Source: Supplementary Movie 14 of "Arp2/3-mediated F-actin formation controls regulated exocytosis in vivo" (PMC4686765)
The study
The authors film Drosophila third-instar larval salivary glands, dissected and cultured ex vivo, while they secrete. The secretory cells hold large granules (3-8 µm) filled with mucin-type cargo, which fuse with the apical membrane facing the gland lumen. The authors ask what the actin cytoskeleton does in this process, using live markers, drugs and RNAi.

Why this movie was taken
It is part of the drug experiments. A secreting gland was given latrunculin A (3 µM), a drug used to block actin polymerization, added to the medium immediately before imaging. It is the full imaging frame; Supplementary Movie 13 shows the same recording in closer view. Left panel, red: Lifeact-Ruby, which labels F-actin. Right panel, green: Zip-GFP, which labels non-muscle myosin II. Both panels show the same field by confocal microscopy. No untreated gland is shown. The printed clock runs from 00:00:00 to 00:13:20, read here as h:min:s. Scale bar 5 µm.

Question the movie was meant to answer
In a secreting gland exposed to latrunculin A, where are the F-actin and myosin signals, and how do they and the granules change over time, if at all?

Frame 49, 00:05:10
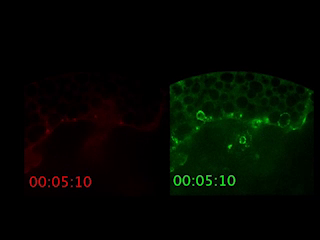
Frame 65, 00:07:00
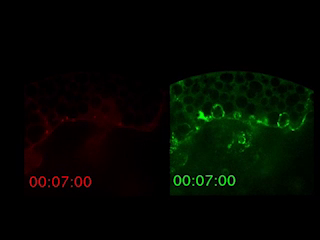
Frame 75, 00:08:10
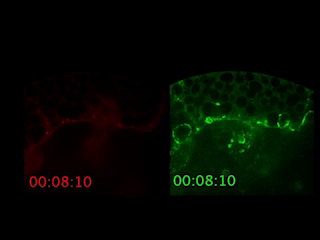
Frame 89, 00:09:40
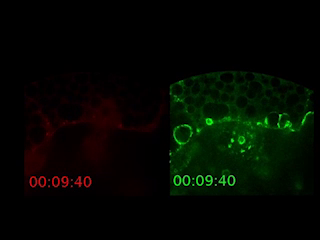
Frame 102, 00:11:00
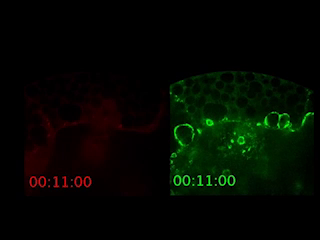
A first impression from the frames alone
Myosin II builds near-complete shells on granules that carry no detectable F-actin coat. Seen: successive granules gain Zip-GFP arcs that close into rings (about 00:04:00, 00:05:00, 00:05:50, 00:07:00 and 00:09:40), while Lifeact shows no matching ring. At 00:00:00 the same channel did show granule coats. Established: in untreated glands, F-actin precedes myosin on fused granules. Inference: a fused-membrane signal such as Rho-Rok or a lipid change may recruit myosin with few or no filaments. Residual filaments below Lifeact detection remain possible.

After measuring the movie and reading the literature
Myosin coats secretory granules without a visible actin coat
In one fly salivary gland filmed under each of two actin-blocking drugs, the motor protein myosin II still wrapped granules beside the lumen while the actin marker showed no coat of normal strength, as the paper's own figures show without comment; a faint actin layer is not excluded.

Glue granules in the fly salivary gland normally gain an F-actin coat after fusing with the apical membrane, and myosin II follows about 25 s later. Does myosin still arrive when the actin coat is prevented?

The tests that would settle the cause are missing: no phalloidin on a myosin ring, no Rho or Rok probe, no Rok inhibition. What follows concerns what is seen.

In the latrunculin A recording, five granules by the apical or lateral membrane carry near-complete Zip-GFP shells from about four minutes on. None of the five has a Lifeact ring of the strength seen on coated granules, but only three (A-C) are clean in this movie. The other two touch bright red membrane, and their red excess (up to 5.2) equals that of early coated granules in this small frame. The closer view of the same recording covers two of the five. One is at the level of a bare granule rim (Lifeact 1.4-1.9 against 1.7-2.5). The other starts slightly above it (4.3) and falls to 1.8 while Zip rises from 23 to 120. The same measure gives 28 on a coated granule at time zero and up to 89 on the one untreated granule. Red does not fall overall, which argues against bleaching.

Two shells in the single cytochalasin D recording show the same dissociation: Zip 25-60, Lifeact 0.7-3.6, with a faint red rim on the later one.

So myosin shells do not need a normal actin coat, in two recordings. Whether they need no filaments at all is open: the faint residue, and a positive Zip-Lifeact correlation around two rings, keep sparse filaments alive as a rival. Rho and Rok are plausible because they recruit myosin without F-actin in fly S2 cell furrows, but that is untested here.

The paper prints the result in Fig 3c and Supplementary Figs 4a and 5b, using it only to show that actin is lost; its Discussion keeps the order actin then myosin. A 2020 review describes myosin IIA recruitment to granules as F-actin independent, while noting that dependence had been suggested with a citation of the fly work. What is left as new is a fly instance of a known kind, already visible in the source figures. The steady rise under latrunculin and pulses under cytochalasin are a lead from one recording each.

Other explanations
1) Sparse residual filaments, below or near Lifeact detection, hold the myosin. For: Lifeact stays on the apical membrane; shell 2 and the late cytochalasin shell show faint red excess (up to 4.3); Zip and Lifeact correlate on B and C (r 0.39-0.61); cytochalasin can leave filaments (established knowledge). Against: rims without Zip give 1.7-2.5; on shell 2 Lifeact falls from 4.3 to 1.8 as Zip rises fivefold; shell 1 is at rim level. About 0.4, not excluded.
2) Myosin self-assembly or aggregation settling on membranes. For: Zip also brightens on lateral borders and as puncta. Against: shells appear on granules at the apical side, not on deeper ones. About 0.15.
3) Red clipped, bleached or out of focus. Against: dark granules, apical line and diffuse signal remain visible in red; mean red does not fall. About 0.03.
4) Myosin left from a pre-drug coat. Against: C and E in the closer view, and both cytochalasin shells, are bare before the shell appears (by eye). For A, B and D not tracked individually. About 0.05.
Estimates are not exclusive: 1 can act with the best explanation.

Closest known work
Nearest: PMC7348895 (opened, passages; review, 2020). It says recent studies show NMIIA recruitment is F-actin independent and imply another receptor on the granule surface, and that myosin recruitment had been suggested to depend on coat formation, citing the fly glue-vesicle study (Rousso 2016). Same: dissociation on secretory granules. Differs: the independent cases appear to be mammalian (primary papers not opened). Left as new: only the fly glue-granule instance, already printed in the source figures.
PMC1762308 (opened, passages): F-actin not required for Rok-dependent myosin II recruitment in Drosophila S2 furrows. Same motor and organism, different membrane.
PMC10038153 (opened, passages): orders Lifeact, Rho1 sensor, Dia and Zip on glue granules; no drug test in the passages read.
PMC10501449 (opened by keyword): no match for the words tried.
PMC4359923 (abstract only): ROCK1 and MLCK1 activate myosin on actin coats in lung cells.
Rousso 2016 itself was not opened, so a fly drug test there is not excluded.

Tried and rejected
Bleaching or lost red focus. Leftover pre-drug coats for C, E and the cytochalasin shells. Full-field Lifeact numbers for D and E as decisive: neighbouring bright membrane confounds them; E was redone on free arcs in the closer view, D could not be. Reading the weak Lifeact excess as proof of no filaments: not supported, since shell 2 exceeds the rim control in 3 of 4 frames. No direct prior report in fly glands in the searches, which cover only the open-licence set.

